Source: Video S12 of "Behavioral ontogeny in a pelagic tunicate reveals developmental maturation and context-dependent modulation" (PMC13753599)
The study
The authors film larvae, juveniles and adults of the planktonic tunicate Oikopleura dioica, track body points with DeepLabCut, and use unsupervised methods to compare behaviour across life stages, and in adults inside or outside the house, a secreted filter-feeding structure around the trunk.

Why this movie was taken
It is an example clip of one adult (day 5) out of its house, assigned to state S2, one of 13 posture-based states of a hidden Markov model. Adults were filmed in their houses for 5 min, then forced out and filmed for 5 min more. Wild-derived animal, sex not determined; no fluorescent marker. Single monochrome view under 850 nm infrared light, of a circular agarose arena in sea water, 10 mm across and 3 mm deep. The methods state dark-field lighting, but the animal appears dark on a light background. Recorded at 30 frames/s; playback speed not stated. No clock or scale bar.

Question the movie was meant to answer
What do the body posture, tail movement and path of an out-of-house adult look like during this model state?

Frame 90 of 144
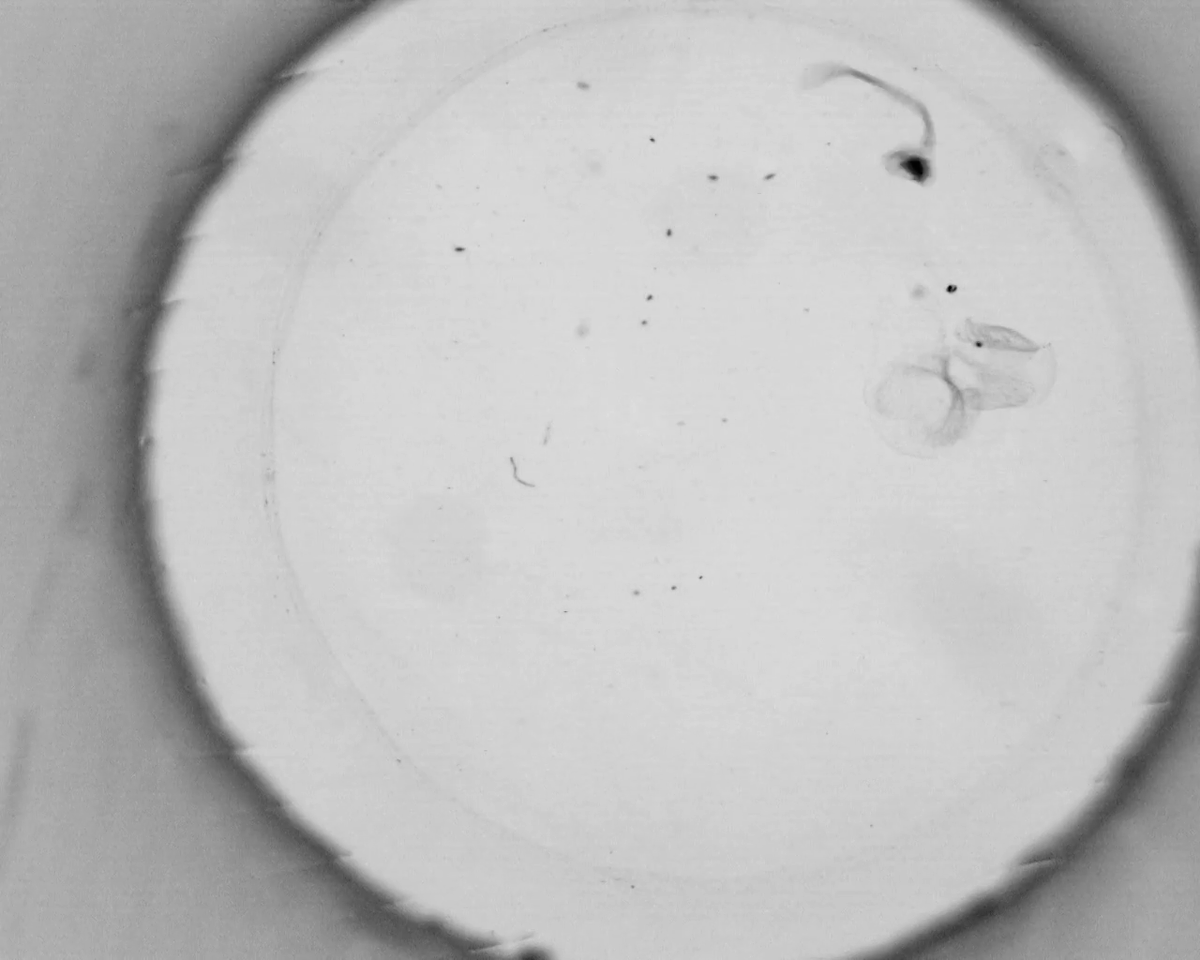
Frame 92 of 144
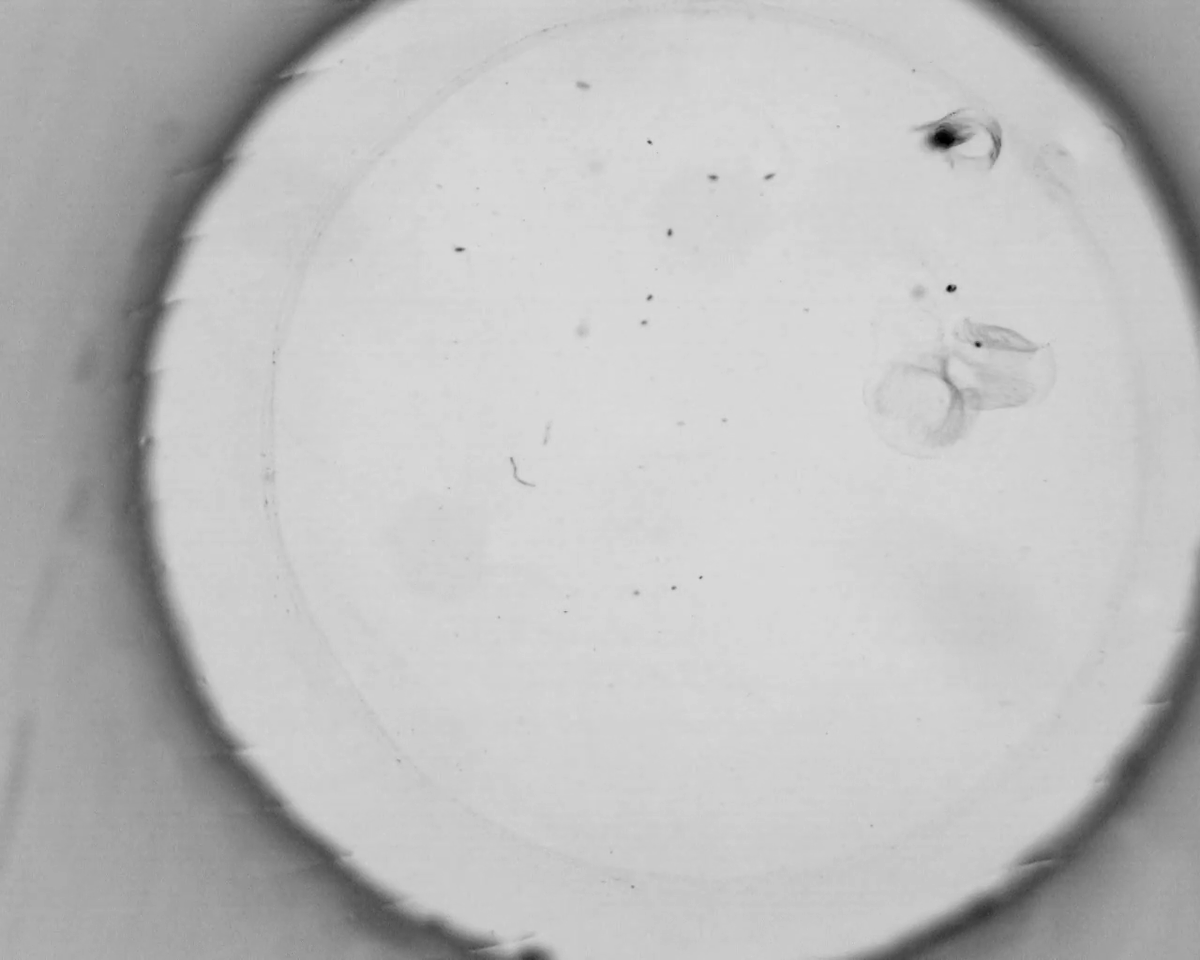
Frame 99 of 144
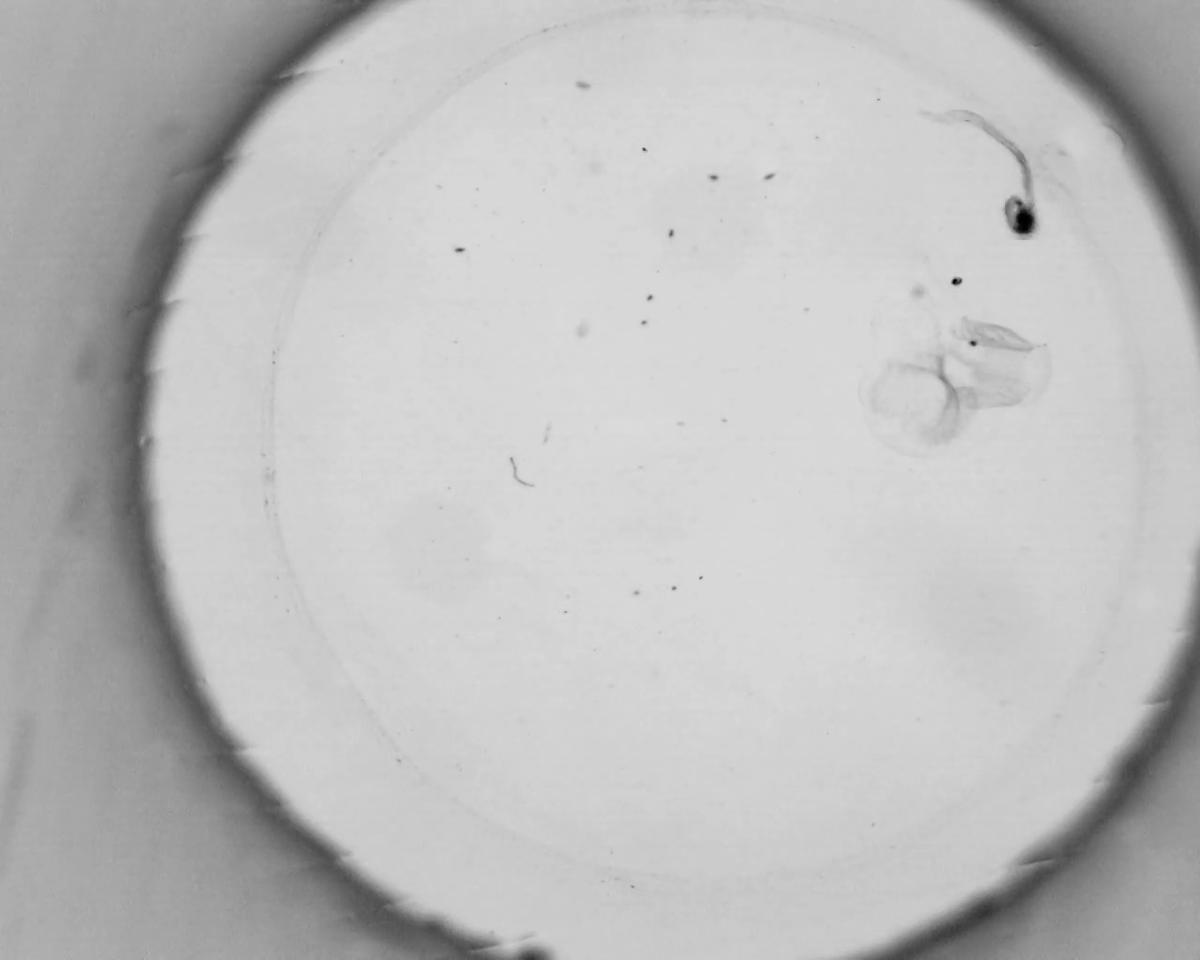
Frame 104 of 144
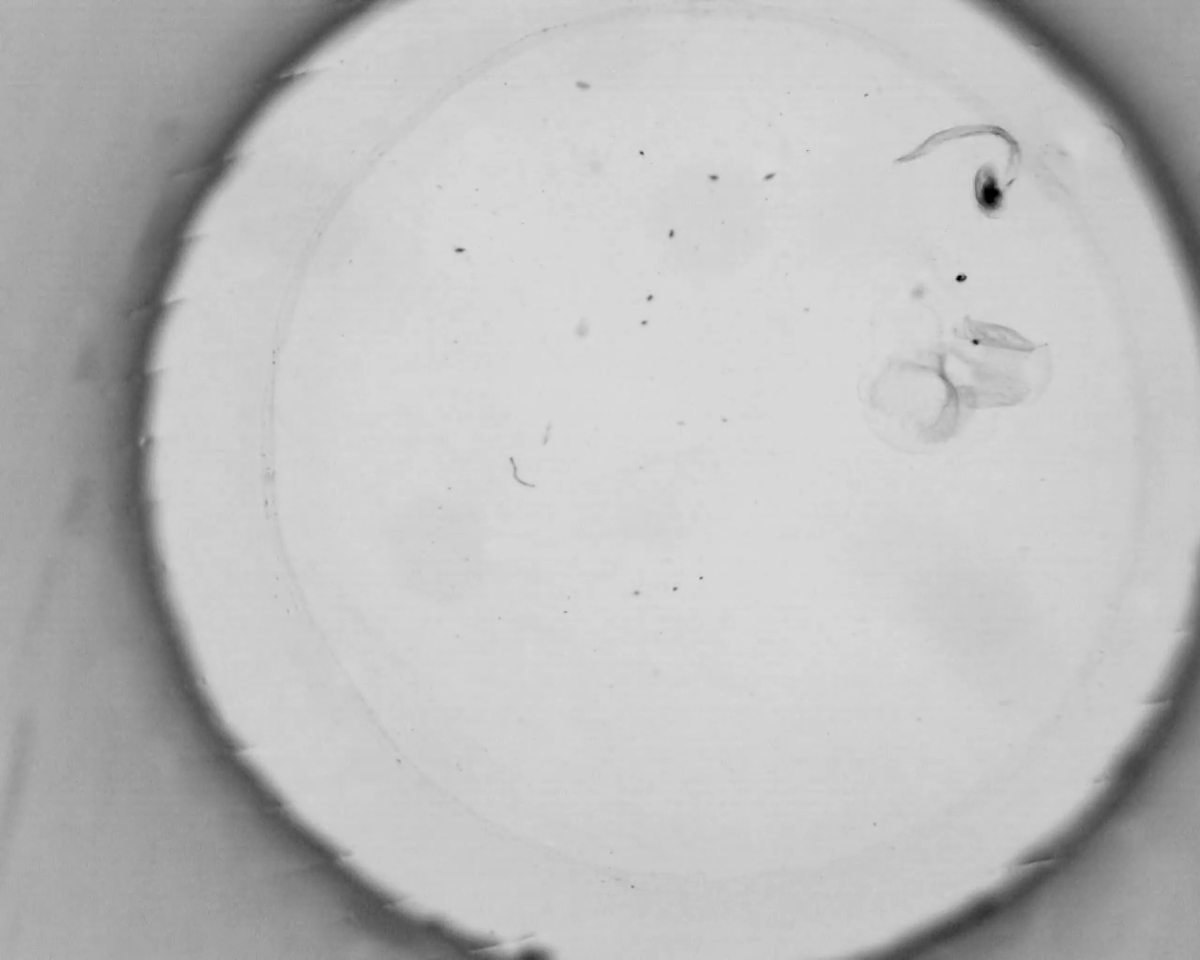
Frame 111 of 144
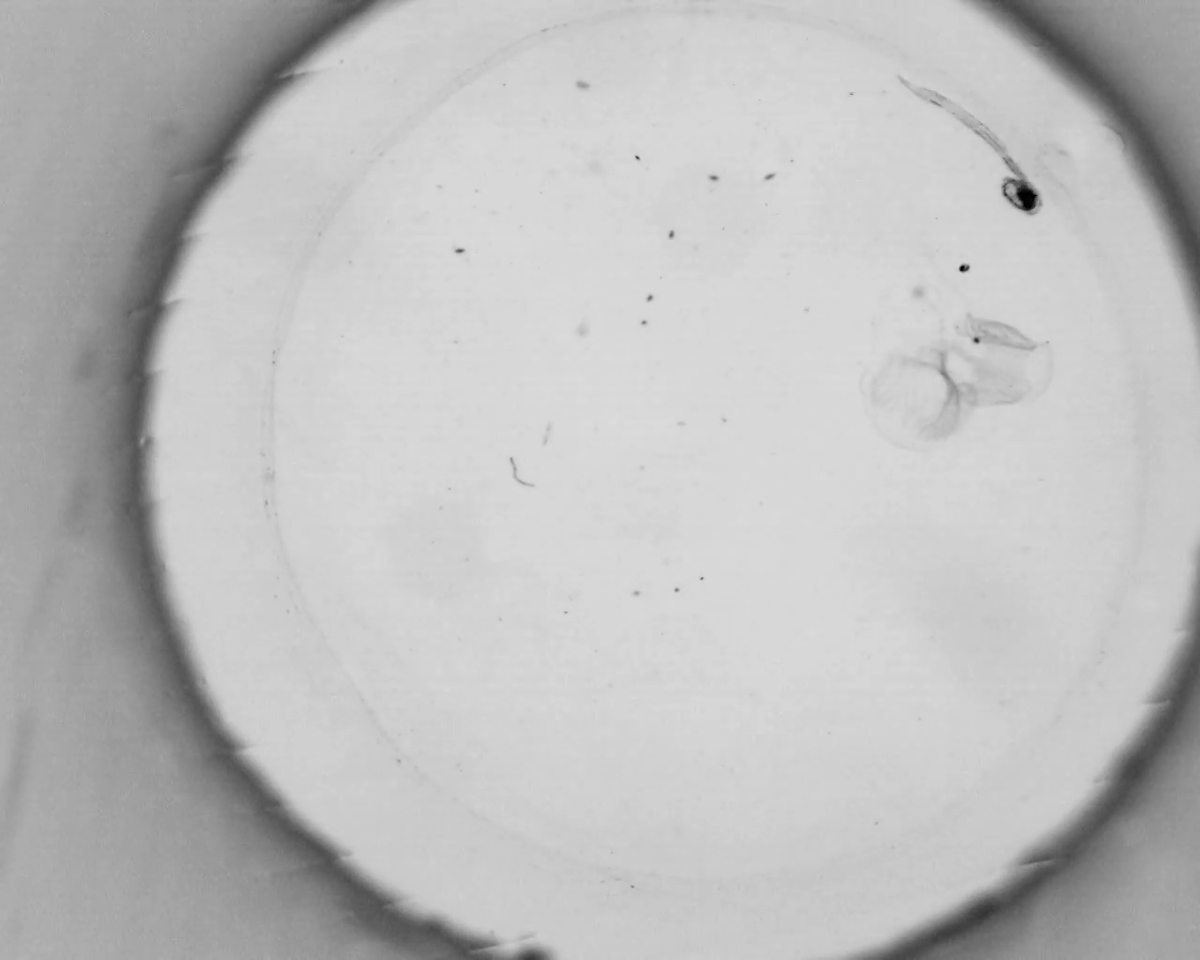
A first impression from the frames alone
The nearly stationary beating adult appears to pump water across the arena. Seen in frames: the distant small particle is almost still through frames 62-82, begins moving around frames 86-90 when the second bout starts, and travels roughly half a millimetre away from the animal by frame 144. Over the same period the dark particle near the house moves toward the trunk. Two specks between them stay fixed, which rules out camera shift. From 99 to 144 the trunk's net displacement is only about 0.2 mm. Established knowledge: inside the house the tail works as a pump. Inference: the local beating is not just failed swimming but has a net pumping direction, trunk side in and tail side out, as inside a house. A free body pumping in one direction should be pushed the other way, so the lack of travel is unexplained: strokes may cancel, or the body may be held by the wall, floor or mucus.

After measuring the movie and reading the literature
Swimming in place drives an arena-wide water current
When one small tunicate outside its house beat its tail near the arena edge without getting anywhere, specks and its discarded house were drawn toward it while specks across the dish were pushed away, and this flow died down when it rested.

Oikopleura uses its tail to swim when free and to draw water through filters when in its house. The first reader saw specks move while a house-free adult beat its tail without travelling, and proposed a trunk-to-tail pump. Two tests of that reading fall short: flow along the tail axis came out mostly against it, and wall contact cannot be tested in one view.

The flow itself is real, in one animal and 2 of 2 in-place bouts. The far speck, about 4 mm away, creeps at 0.04 px/frame in the pause (63-83), restarts with beating at about 84-86, and is carried 52 px (0.60 mm) by frame 144. The dark particle starts several frames later, reaches the trunk at about 140 and is swept past it. The discarded house is drawn 0.25 mm toward the animal. Of 55 other spots, 22 exceed 0.1 px/frame in beating and 2 at rest. Of 15 fast tracks, 9 of 10 in the upper arena move away and 5 of 5 in the lower arena move back: one circulating cell. Floor specks stay within about 2 px.

Several measurements blur this. Some spots drift at rest: 11 of 70 at frames 1-17 and 5 of 66 at 50-84. The far speck coasts through brief lulls at 111-114 and 126-127, so the flow follows bouts, not strokes. By an axis read by eye, only 3 of 10 fast upper specks move along the tail, all close to it; the automatic axis gave no better result.

The simplest account is ordinary thrust with travel blocked or cancelled near the edge. The animal had just dashed at up to 100 px/frame (35 mm/s); over 99-144 it gained 22 px while lashing about 22 px per frame, 0.2-0.9 mm from the inner ring. A swimmer that cannot advance pushes water instead, and in a closed dish that water returns. A cruising adult in Video S13 gave weaker flow, but dozens of specks still moved and depth is unknown, so this support is slight. The source of the reaction force is inferred. No mucus thread is visible, though one is not excluded. House-like pumping is not shown.

The source paper passages, captions and Figs S3, S7 and S8 contain no flow outside the house; Fig S8C plots local, edge-bound paths. The nearest study, PMC10688231, found flow perpendicular to a free swimmer's tail and credited pumping to the tail chamber. What is left as new is a sustained millimetre-scale cell without that chamber, which is modest and physically expected. Beads in two views, with and without wall contact, would decide.

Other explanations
1. Stroke or turning cancels travel, no outside holding (0.18): for, trunk turns every frame and lashes about 22 px/frame, and outflow is spread sideways; against, a force-free body should not keep a strong far cell, though inertia leaves room. 2. Held or reeled by an unseen mucus thread to house or wall (0.10): for, house and dark particle both approach; against, no thread in high-pass medians, dark particle passes freely. 3. House-like pumping programme without a house (0.07): for, bent trunk, in-place beating; against, large irregular lashes, turning, and outflow mostly not tail-parallel. 4. Convection or pre-existing circulation alone (0.03): far speck 0.04 px/frame in the pause, restarts with beating; leftover drift exists at frames 1-17. 5. Camera or tracking artefact (0.02): floor specks stay within about 2 px.

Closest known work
PMC10688231 (opened): micro-PIV of O. dioica. Same: tail drives the flow; in-house flow is parallel to the tail and stops with it; one free animal imaged just after leaving its house. Differs: free-swimming flow was near-field and mainly perpendicular to the tail, and pumping was credited to the tail chamber; no in-place beating near a wall and no arena-scale cell in the passages read. My mostly sideways far flow does not contradict it. What is left as new: a sustained millimetre-scale circulation made by one house-free adult beating in place. PMC12854670 (not opened, abstract only): sessile versus swimming ciliates' feeding currents; other organisms.

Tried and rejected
Convection alone, camera drift and random stirring: rejected by the pause and floor-speck controls. Splices: no duplicate frames, long tracks continuous. Automatic tail axis: unreliable and unfavourable, reported above. S3 bouts: fastest 'tracks' include the animal itself, inconclusive. Mucus-thread search: none seen, not excluded. One tracking run returned nothing and was replaced. My first version said the flow stops when the tail stops; narrowed to a decay over rest, because the far speck coasts through brief lulls.

